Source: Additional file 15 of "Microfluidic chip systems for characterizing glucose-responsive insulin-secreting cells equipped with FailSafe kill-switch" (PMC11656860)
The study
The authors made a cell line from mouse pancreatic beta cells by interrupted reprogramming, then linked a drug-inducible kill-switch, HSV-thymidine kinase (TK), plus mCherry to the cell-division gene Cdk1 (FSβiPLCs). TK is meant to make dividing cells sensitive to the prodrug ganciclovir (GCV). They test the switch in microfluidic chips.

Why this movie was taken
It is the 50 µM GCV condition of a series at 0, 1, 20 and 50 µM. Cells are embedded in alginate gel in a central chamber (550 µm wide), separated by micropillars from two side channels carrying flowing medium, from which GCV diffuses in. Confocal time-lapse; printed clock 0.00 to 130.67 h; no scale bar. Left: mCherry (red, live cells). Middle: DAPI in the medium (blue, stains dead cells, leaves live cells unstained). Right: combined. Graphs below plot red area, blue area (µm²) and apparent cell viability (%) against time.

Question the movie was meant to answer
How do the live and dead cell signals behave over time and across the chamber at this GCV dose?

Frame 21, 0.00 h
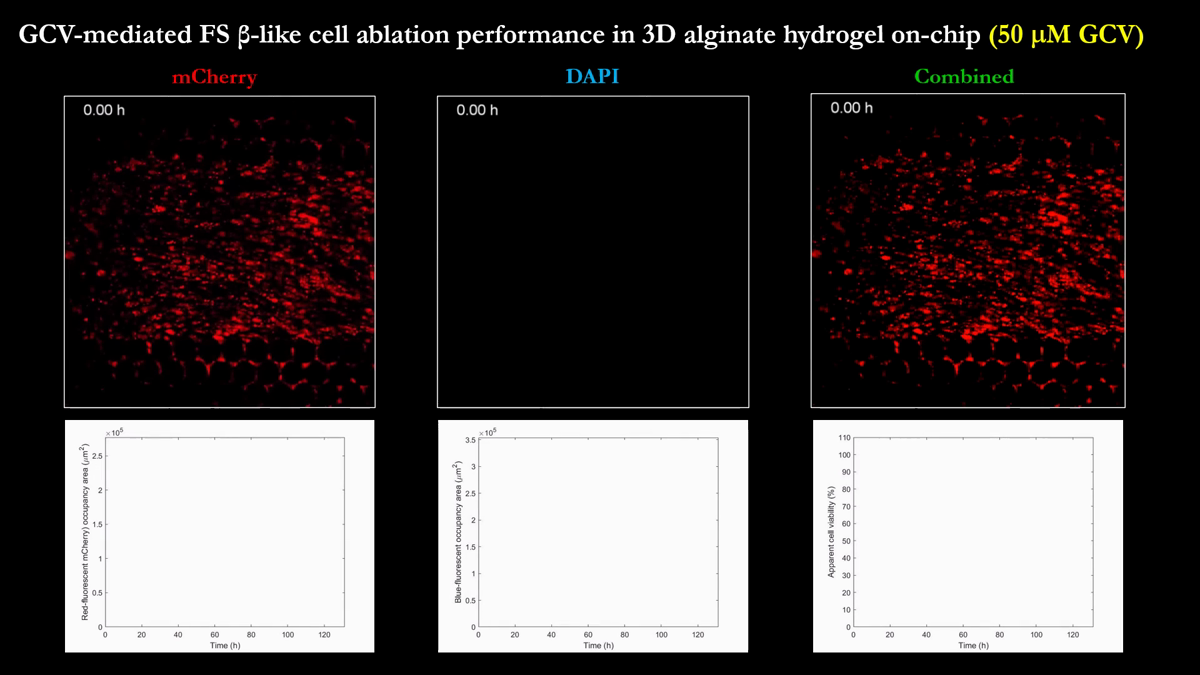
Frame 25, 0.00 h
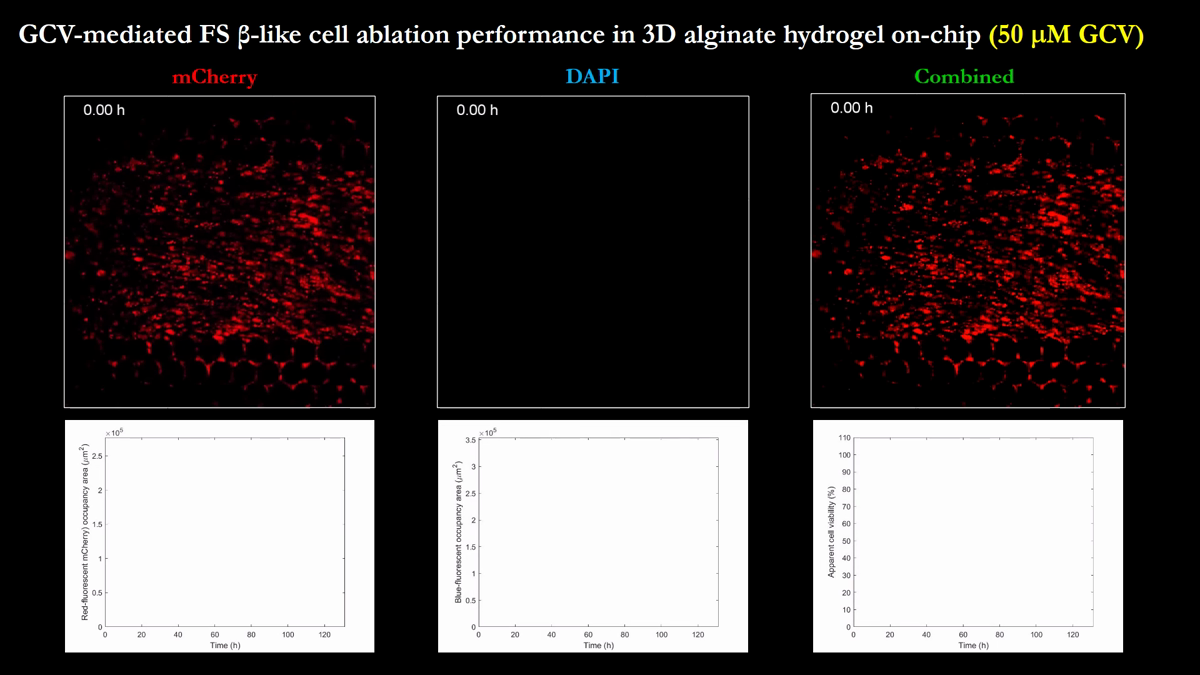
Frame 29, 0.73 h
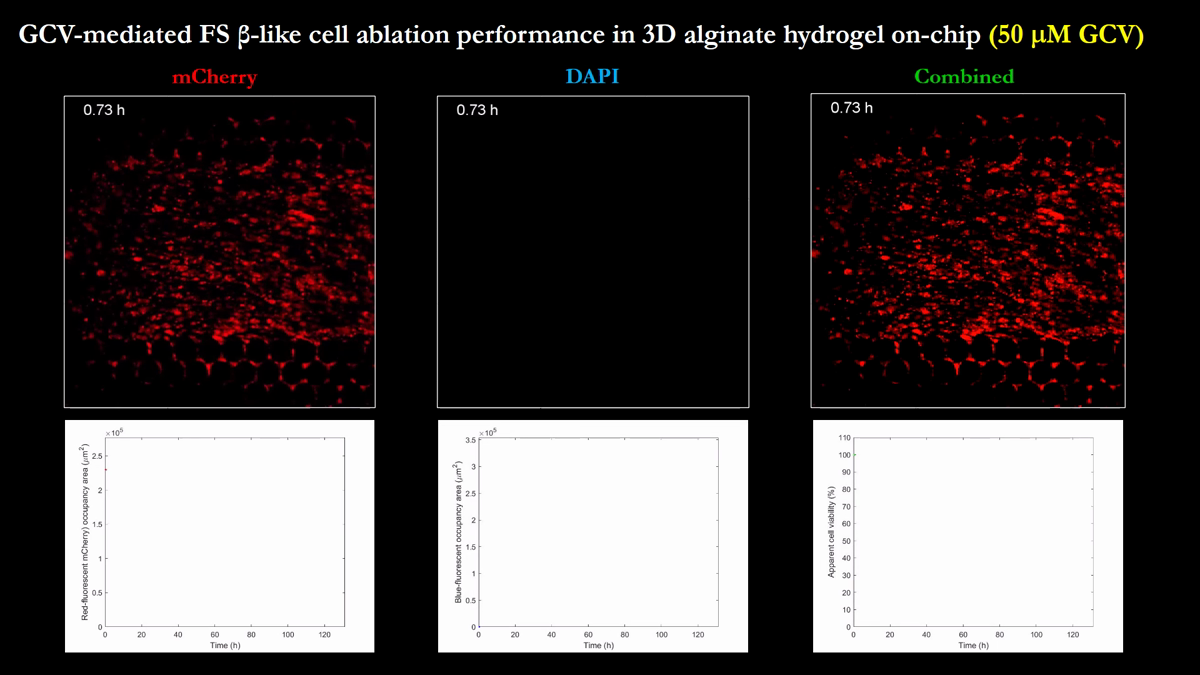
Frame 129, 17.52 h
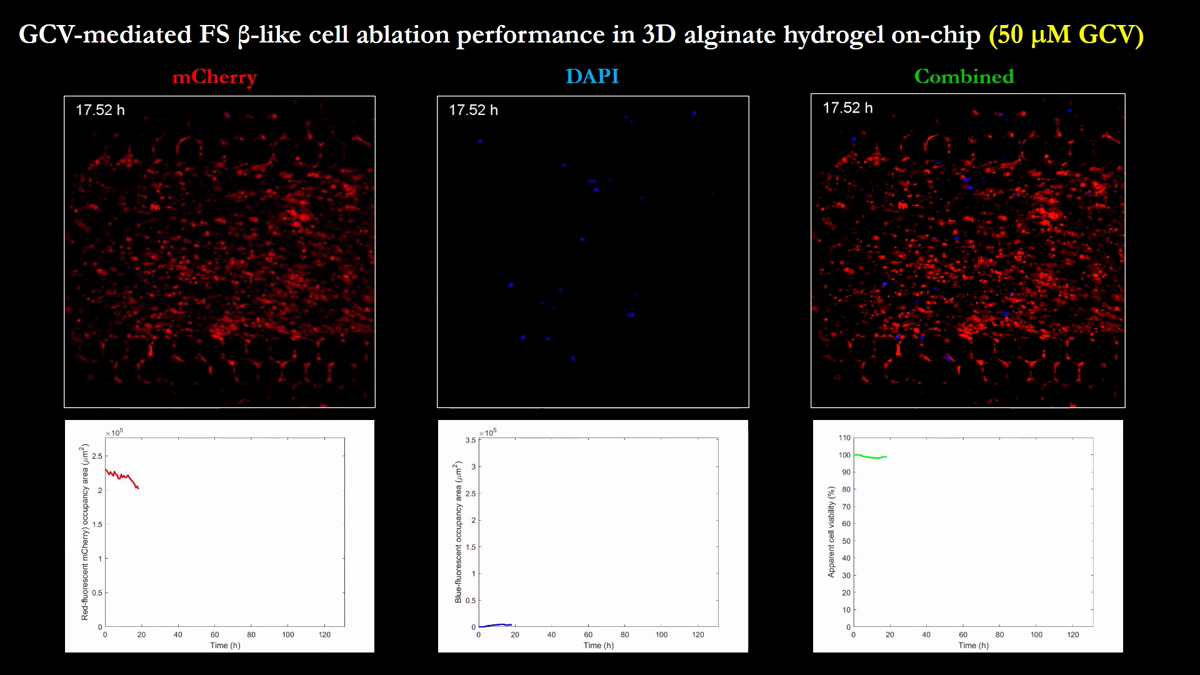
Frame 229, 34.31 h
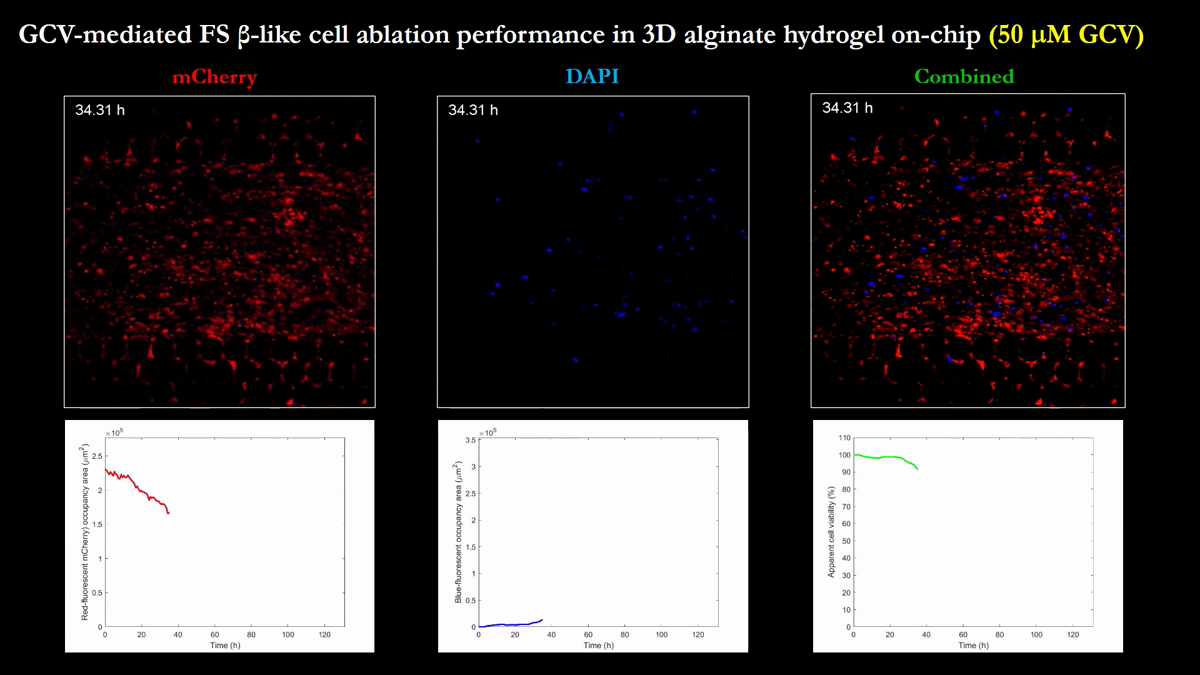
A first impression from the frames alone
Cdk1-linked mCherry falls before cells become permeable, opposite to a simple S/G2-arrest expectation. Frames: plotted mCherry area drops from about 2.3 to 1.65 x10^5 µm² by 34 h, mostly after 14 h. Over that time DAPI area reaches only about 0.13 x10^5, and viability stays near 98-99% until about 25 h. Established knowledge: TK/GCV commonly delays cells in S or G2, when Cdk1 is usually high, so arrested cells might be expected to hold or gain reporter. Inference: cells may shrink, shut down Cdk1 through a p53/p21-type response, or leave the cycle before rupture. If TK falls with Cdk1, the switch would also weaken itself in damaged cells. The notes report no such early drop at 0 and 20 µM, which argues against simple bleaching, but a focus change in this chip remains possible.

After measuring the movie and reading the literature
Red signal fades before dead-cell stain; cause unknown
In one chip at 50 µM ganciclovir most tracked cells lost part of their red Cdk1-linked signal more than a day before many cells took up the dead-cell stain, but the 20 µM chip did not do this, faded cells were not shown to be likelier to die later, and neither a drug effect nor an imaging fault could be proved.

The cells carry mCherry and a suicide enzyme on the Cdk1 transcript. Red fading before rupture could therefore mean that damaged cells shut down Cdk1, and their own kill-switch. Tests that could prove this (a constitutive colour, z-stacks, replicate chips, TK and Cdk1 levels) are not available here, so the cause stays open.

Seen: plotted red area at 50 µM falls from about 2.24 to 1.69 x10^5 µm² by 34 h, while blue reaches about 0.11. The image agrees after a brief early rise, and thresholding exaggerates it: area 0.69, mean intensity 0.76. Among 212 reliably tracked cells 168 fell below 0.9 of their 8 h red, median 0.72; 2 of all 328 tracked cells were DAPI-positive. This is one chip.

Against a drug-specific reading, fading is not ordered by dose: median 0.85 without drug, 0.80 at 1 µM, 0.95 at 20 µM, although 20 µM cells later die in large numbers. The fade starts early and does not accelerate with killing. The most faded third was DAPI-positive by 120 h in 43 of 70 cells, against 36 of 72 and 38 of 70; later-positive and other cells had faded equally (0.70 and 0.73, p=0.72). At 20 µM, where tracking is best, 95 red cells stayed at 0.95 until three hours before DAPI entry and then halved, as expected for leakage. Tracking is weaker at 50 µM, so a modest link could be missed.

Against an imaging reading, the fade is largest at the highest dose and clearly exceeds the drug-free chip. Sharpness does not fall after the first hour. I first blamed the gel, because only this chip's cells slide along the chamber, by about 15 px. A direct test did not support this: cells that moved more faded less (rho +0.19, p=0.005), and local convergence had no relation to fading. Bleaching is possible with imaging every 5 min and no correction mentioned, but the 20 µM chip barely fades and laser settings are not given.

The paper prints the red curve only inside the video. Its figure shows red/(red+blue), which hardly responds to fading while blue is near zero. Its Ki67 loss fits either cycle exit or selective killing. CDK1 is already a listed p53-p21-DREAM target, so even the biological reading would be a new setting for known repression.

Verdict: early fade confirmed in one chip; cause undecided, non-specific brightness loss favoured at about 50%, drug-linked reporter loss about 30%.

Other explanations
A. GCV-driven loss of Cdk1-mCherry before rupture (p53/p21 repression or cycle exit): about 30%. For: biggest fade at 50 µM; mostly gradual, DAPI-negative; Ki67-positive cells 79% to 54% by day 4 at 50 µM in 2D (Fig. 2f); CDK1 is a listed pathway target. Against: 20 µM fades least (0.95) yet dies in large numbers later; no shown link between fading and DAPI entry; 1 µM and drug-free chips fade too. The Ki67 fall may be selective death of dividing cells.
B. Gel sliding or cells leaving focus: about 10%. For: only this chip slides. Against: more motion goes with less fade; no link with convergence; sharpness holds.
C. Clearance or shrinkage of dying cells without DAPI: about 10%. Against: the fade is spread over most cells; only 13% of reliable tracks fall below 0.4. For: losses are partly step-like (largest 3 h drop is 43% of the loss, where uniform fading gives 11%), though tracking noise also does this.
D. Thresholding alone: excluded; mean intensity and single cells fall too. It does exaggerate the plot.

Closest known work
Nearest opened: PMC4705690 (passages): lists CDK1 among 210 p53-p21-DREAM-CDE/CHR candidate targets lowered after p53 activation. Same: the proposed route to lower Cdk1. Differs: other cells, no TK/GCV, no live reporter.
PMC11656860 (source, opened): same movie; reports falling viability and Ki67, not reporter loss.
PMC5418196 (abstract only, not opened): Cdk activity persists after DNA damage until cells exit the cycle from G2.
PMC8160354 (abstract only): FailSafe TK on cyclin D1 for ablation in neural transplants; no reporter-loss result in the abstract.
The original Cdk1-TK paper (ref. 26) was not found or read. Left as new: only a DAPI-negative red fade in one chip, cause untested.

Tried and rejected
Gel sliding as the cause, my first choice, tested and not supported. Whole-frame registration read gel motion as image drift until the kymograph showed fixed pillar-region cells. Windowed registration failed on a software option. Pillar-region cells as an unfading reference: too variable (10-90% range 0.05-2.4 across chips). Back-tracing from DAPI onsets at 50 µM is weak: 32% of 188 traces on red at -20 h, against 32% of random places; at 20 µM 65% of 161 against 40%. Only 212 of 328 tracks at 50 µM pass the return test, against 359 of 404 at 20 µM; rejected tracks show less fade (0.89), so the null result on later death has limited power.

